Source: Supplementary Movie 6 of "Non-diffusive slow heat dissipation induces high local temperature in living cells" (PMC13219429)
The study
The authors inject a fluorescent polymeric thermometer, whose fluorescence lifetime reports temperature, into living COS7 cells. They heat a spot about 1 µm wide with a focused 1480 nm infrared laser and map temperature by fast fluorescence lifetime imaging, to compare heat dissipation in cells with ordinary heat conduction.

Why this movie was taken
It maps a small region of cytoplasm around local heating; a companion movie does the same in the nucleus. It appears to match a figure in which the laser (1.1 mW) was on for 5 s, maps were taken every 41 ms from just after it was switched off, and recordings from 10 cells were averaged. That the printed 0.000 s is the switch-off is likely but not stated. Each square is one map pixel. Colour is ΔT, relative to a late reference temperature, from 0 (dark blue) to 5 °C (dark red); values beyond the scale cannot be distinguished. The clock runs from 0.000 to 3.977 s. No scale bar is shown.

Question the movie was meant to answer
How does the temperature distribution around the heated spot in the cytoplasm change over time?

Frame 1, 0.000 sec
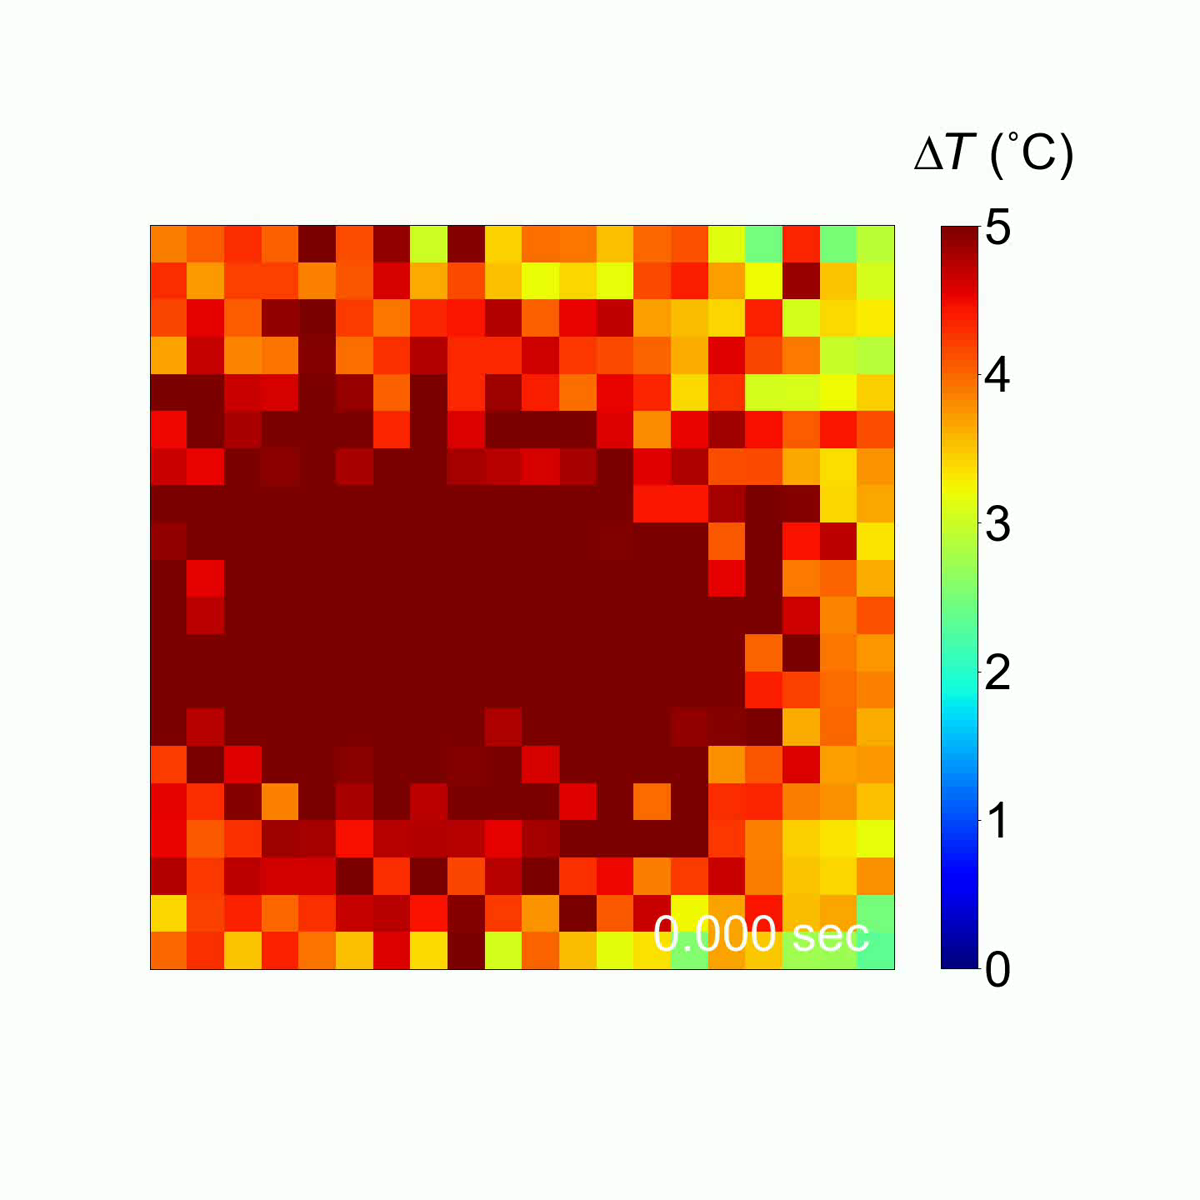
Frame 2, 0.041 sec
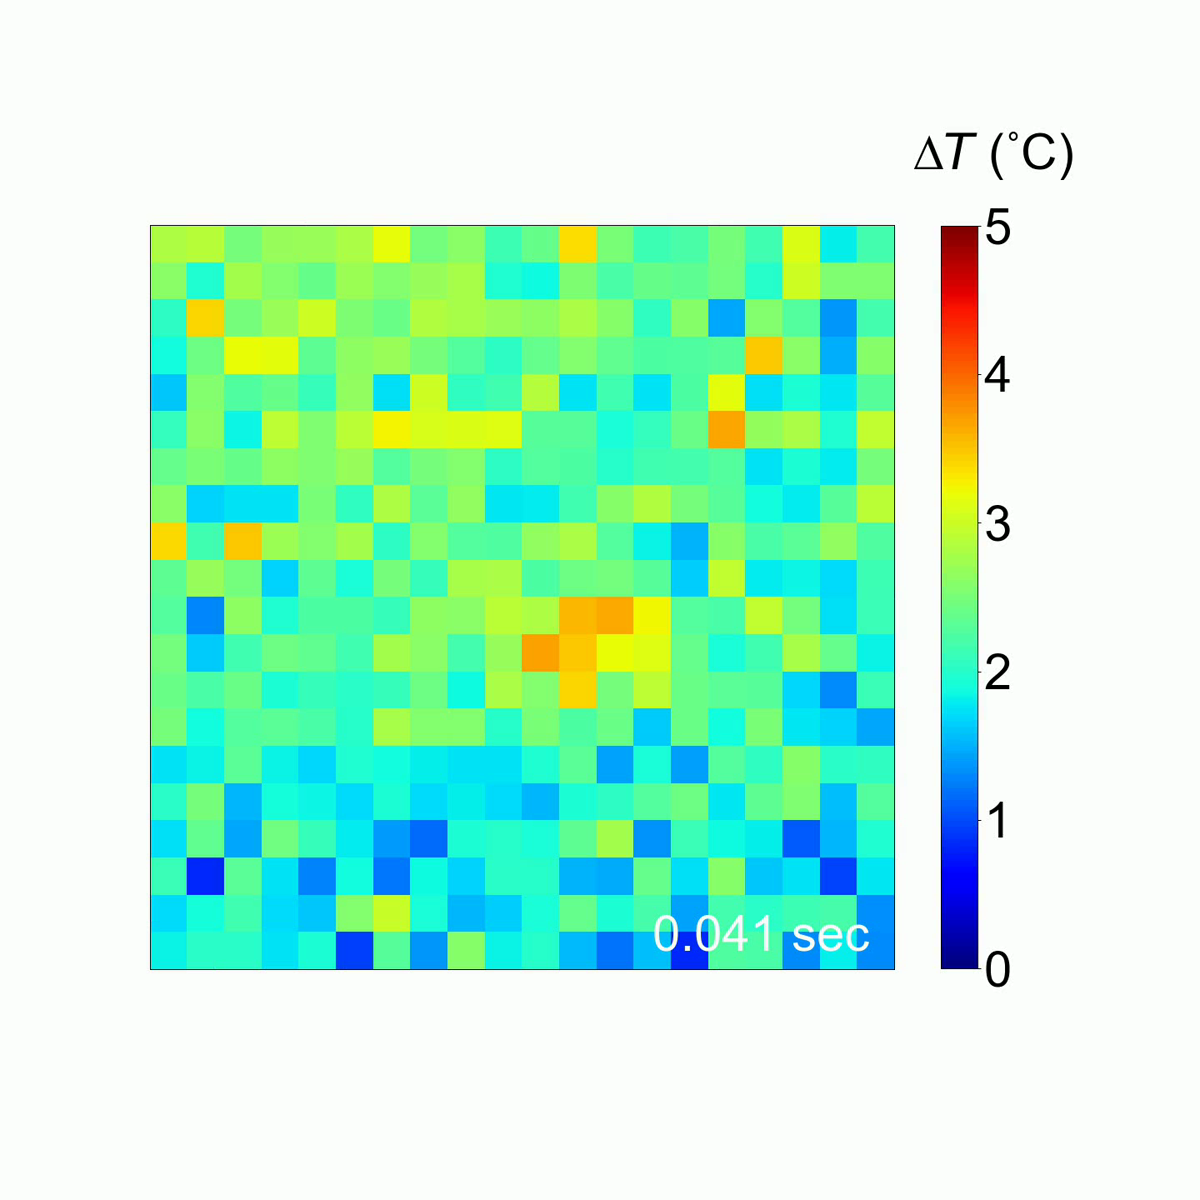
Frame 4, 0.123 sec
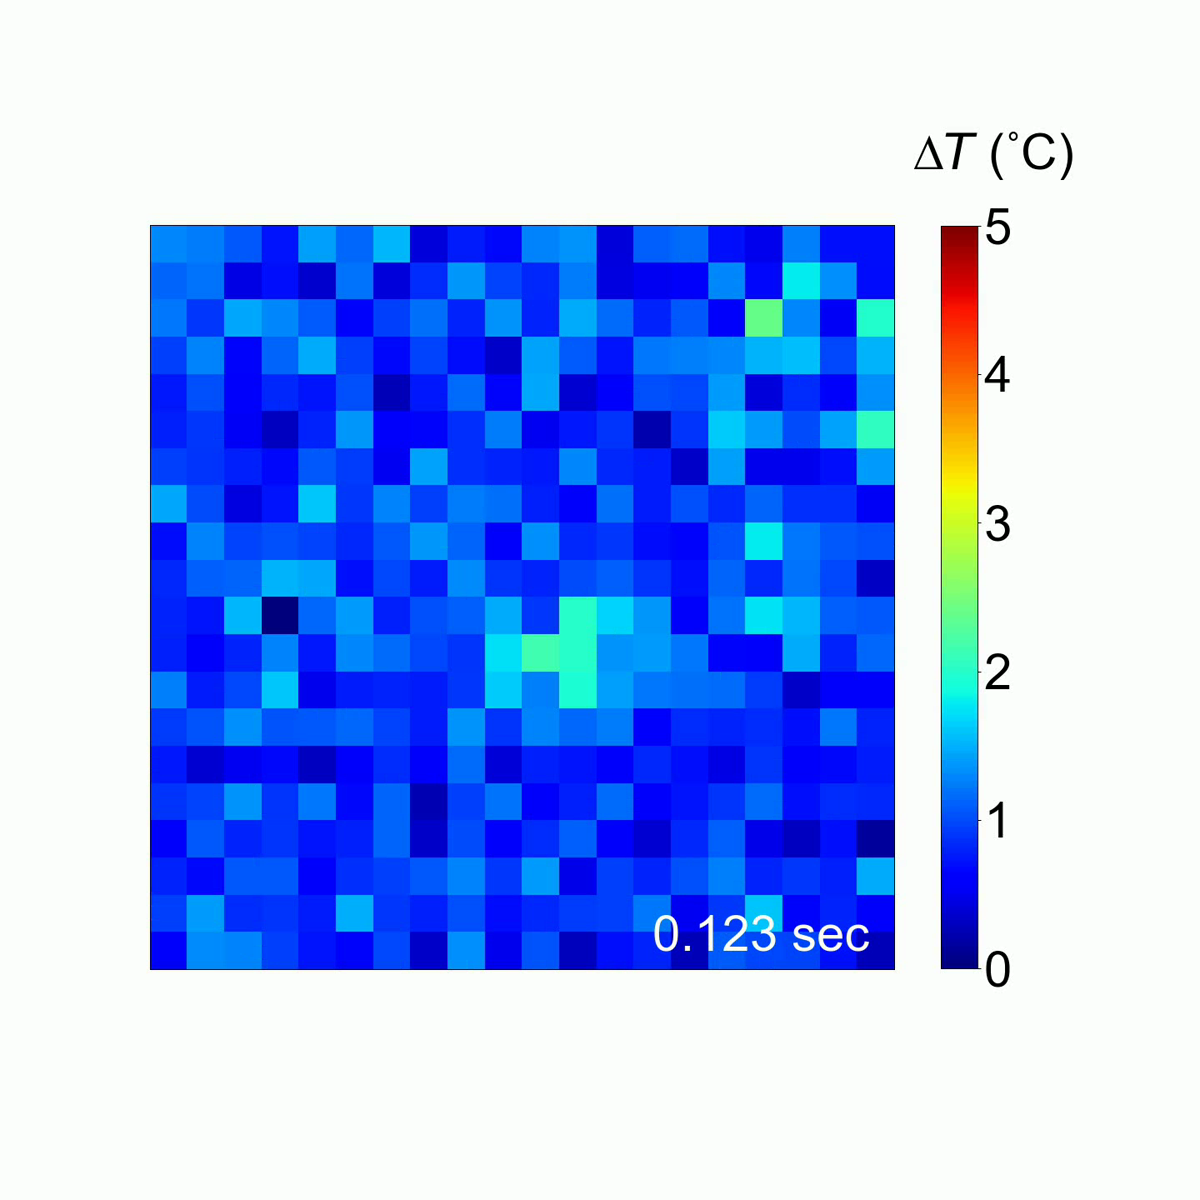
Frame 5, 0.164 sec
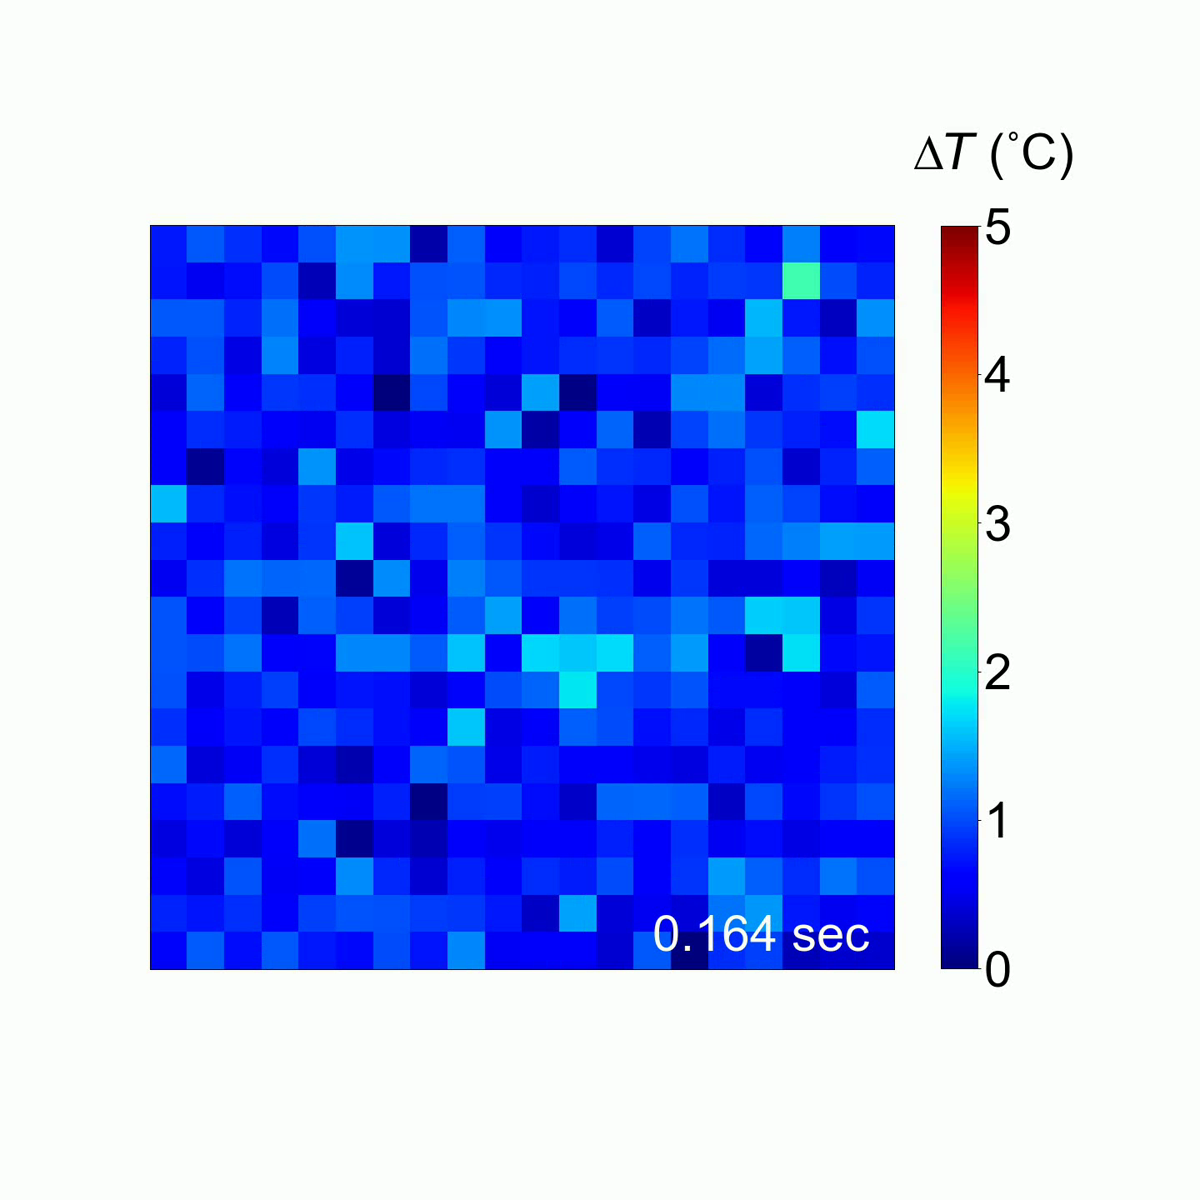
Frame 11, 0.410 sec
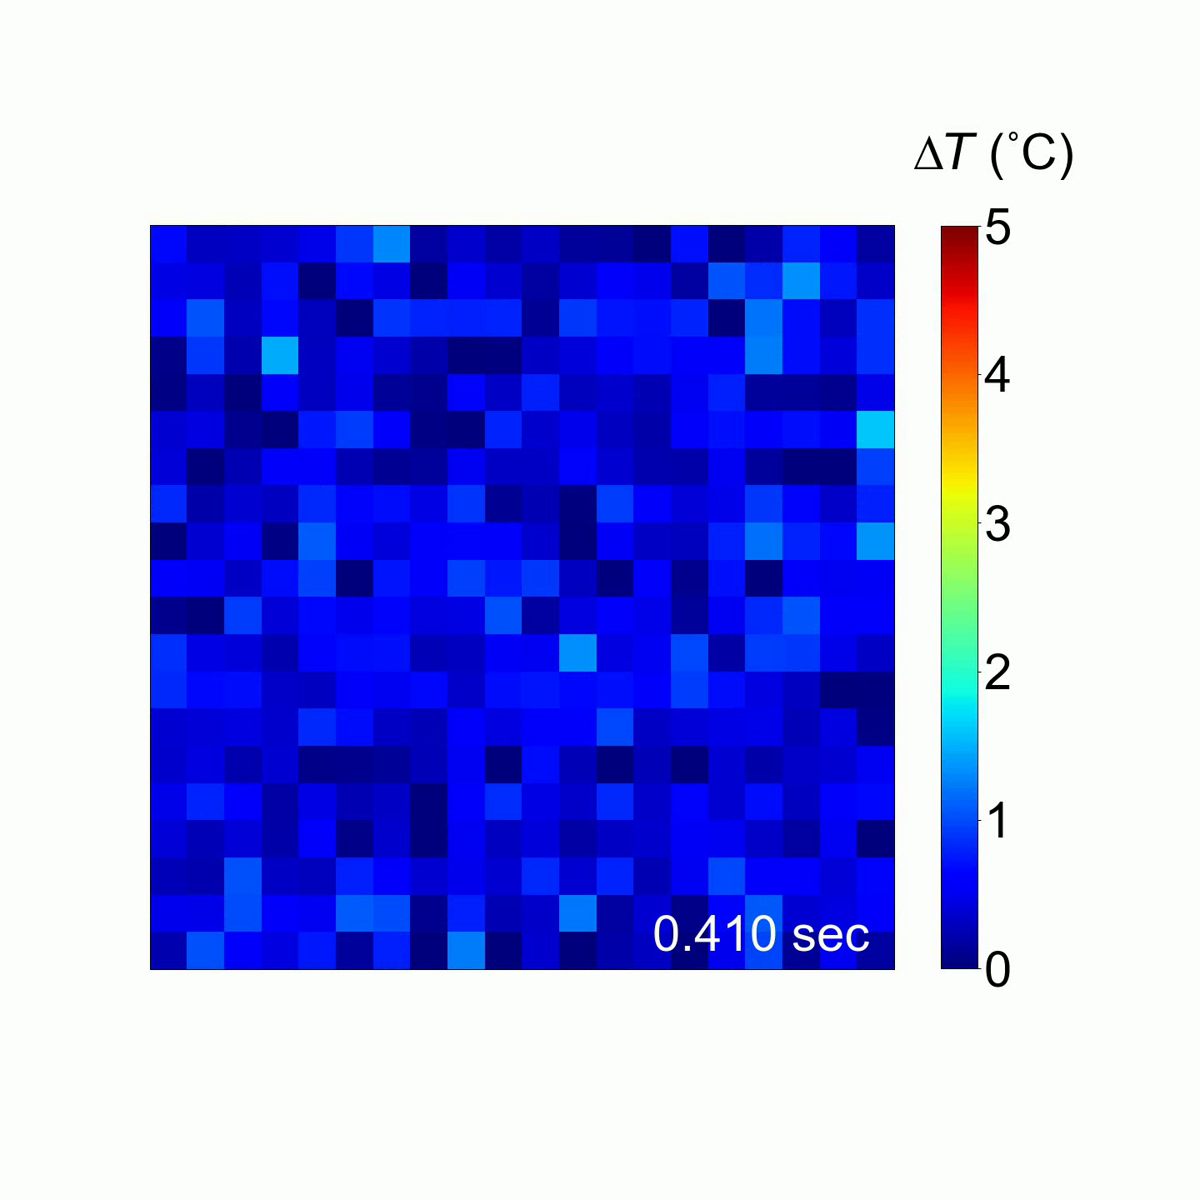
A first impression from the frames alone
The lingering patch would have to release more energy than cytoplasm could plausibly store. Frames: the patch stays about 1 °C above its surroundings at 0.041 and 0.082 s, about 0.4 °C at 0.164–0.246 s, and then fades without spreading. Established physics: keeping a small region warm inside a water-like conductor needs a steady heat output of about 4πkrΔT. Inference: taking a guessed radius of 1 µm, water's conductivity and a 0.2 s decay, the patch would release about 1.5 µJ, or roughly 4×10^8 J per kg of cytoplasm. This is thousands of times its own sensible heat and above the energy content of fuel. A 5 µm radius still gives more than the heat of vaporising water. Sixfold poorer conduction does not close the gap. Slow heat release from structures in ordinarily conducting cytoplasm is therefore very unlikely, which the notes left open. What remains is a thermometer or its local environment that recovers slowly, or a barrier to heat flow thousands of times stronger than water. A probe memory of about 0.2 s, perhaps rehydration or dissolving of collapsed polymer in crowded cytoplasm, would itself be a measurable molecular process.

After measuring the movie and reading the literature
Lingering warm patch is probably not stored heat
In both averaged maps measured (cytoplasm and nucleus), a spot about 1.6 µm wide still reads up to about 1 °C warmer than its surroundings for a few tenths of a second after the heating laser stops; at water-like heat conduction that would need far more stored energy than cytoplasm can hold, so the reading is probably not heat in the water, but what causes it is untested.

Untested first: no local map with a second thermometer, nor with this polymer in water, is available, so what causes the lingering patch is inference. The patch itself is seen, in 2 of 2 local maps measured, each an average of 10 cells.

When a laser heating one point in a cell stops, ordinary conduction should erase a micrometre-sized hot spot within a millisecond. Here, the spot at the authors' heating centre stays 0.96 °C above the surrounding ring at 0.082 s, 0.61 at 0.123 s and about 0.35 at 0.2 s; the average is still just detectable near 1 s, although several single frames after 0.28 s are within scatter. It does not widen. The nucleus shows it too, more slowly, and printed panels show it at the nuclear edge and in HeLa cells. The 0.041 s map should not be used: Methods exclude that frame, and its gradient fits partial laser light.

Could it be heat? The scale bar gives a spot 1.6 µm wide. Keeping it warm in a water-like conductor needs about 6 µW at 0.082 s and 4-7x10^8 J per kg in all; column geometry or sixfold poorer conduction gives 2x10^7-2x10^8, around or above the energy content of fuel. Only a 5 µm sphere with poor conduction brings it near the heat of vaporising water, and the spot is not that large in the image plane. Conduction alone needs diffusivity about 10^5 times below water and a widening that is not seen. The reader's arithmetic therefore stands, given continuum conduction.

The conclusion must be narrower. The authors propose excited biomolecules decoupled from water. That escapes the energy bill, but the reading is then a molecular state, not water temperature. I put 75% on 'not water temperature' and 50% on memory in the polymer or the molecules around it.

For a slow polymer: in the authors' response control, points lie above the 13 ms fit by roughly 2-5% for about 0.4 s (by eye), and the dyes that agreed were compared only as whole-cell averages. Against it: that tail explains at most about half of the excess; cytoplasmic residuals outside the clipped core do not rise with heating temperature; short pulses relax fast; and nucleus, RNA and vesicle effects point to the surroundings.

The patch is published (Fig. 5). I did not find the energy bound in the paper; a similar power argument exists for the 10^5 gap. A second thermometer mapped locally would decide it.

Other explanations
1. Authors' two-population idea: biomolecules stay in high-energy states. For: duration, RNA and nucleus dependence; three dyes agreeing at whole-cell scale. If decoupled from water (about 25%) it escapes the energy bill, but the reading is then a molecular state; the reader's either/or omits this. If it warms the water as released heat (about 7%), the energy bill applies.
2. Barrier to heat flow: needs about 10^5 times lower diffusivity and widening that is not seen; the authors' interface estimate gives 5% (Supp. Note 7). Under 2%.
3. Shutter or misaligned averaging of 10 cells: likely at 0.041 s, possible at 0.082 s. Against later frames: gradual decay, slower in nucleus, fast pulses and liposomes. About 8%; per-cell data would be needed to exclude it.
4. Warm medium, glass or scattered heating: may feed the field-wide tail (ring slow component about 0.9 s), cannot make a 1.6 µm spot. About 3%.
5. Local heat-induced change in the cell (reversible condensation or denaturation): about 20%, not separable here from polymer memory (about 30%).
6. Something else: about 5%.
7. Noise, fixed pattern or fitting bias: rejected for 0.082-0.246 s.

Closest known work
NEAREST OPENED: PMC13219429 (source): same patch, opposite reading, no energy-density test found. PMC7242542, Suzuki & Plakhotnik 2020 (opened, passages): the 10^5 gap, recounting that about 1 µW is needed for a 1 K local rise, with relaxation time near a^2/diffusivity. Same kind of power argument, for steady endogenous heat.
WHAT IS LEFT AS NEW: applying that argument to this decaying, non-spreading patch with its measured size and time course, and pointing out the tail in the polymer control. The argument itself is not new.
NOT OPENED, abstracts only: PMC11029799 (PNIPAM shell collapse kinetics), PMC9654023 (slow phase separation in another polymer), PMC6249317 (apparent nanoparticle heating not predicted thermally), PMC12934980 (thermodynamic objection to hot mitochondria). Song et al., Chem 2021, named in the peer-review file, was not read: heated nanoprobe with slow decay in cells, which may count against a polymer-only cause. Only five searches were made.

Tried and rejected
Fit bias as cause of the constant width: simulated maps recover the width. Fixed bright pixels: subtracted. Chance patch: rejected for 0.082-0.246 s; several later single frames are not individually above scatter. Residual proportional to heating temperature: not seen in unclipped cytoplasm pixels (counts against simple heat-written memory), seen in the nucleus; clipping hides the core's starting profile. Using 0.041 s as clean data: rejected on Methods. My nuclear pixel size in a check (0.24 µm) was wrong; a check gives 0.32 µm, and the nuclear rows of a check are not used. The comparison of Supp. Fig. 8b with the patch is by eye with an assumed lifetime span, so only order of magnitude.

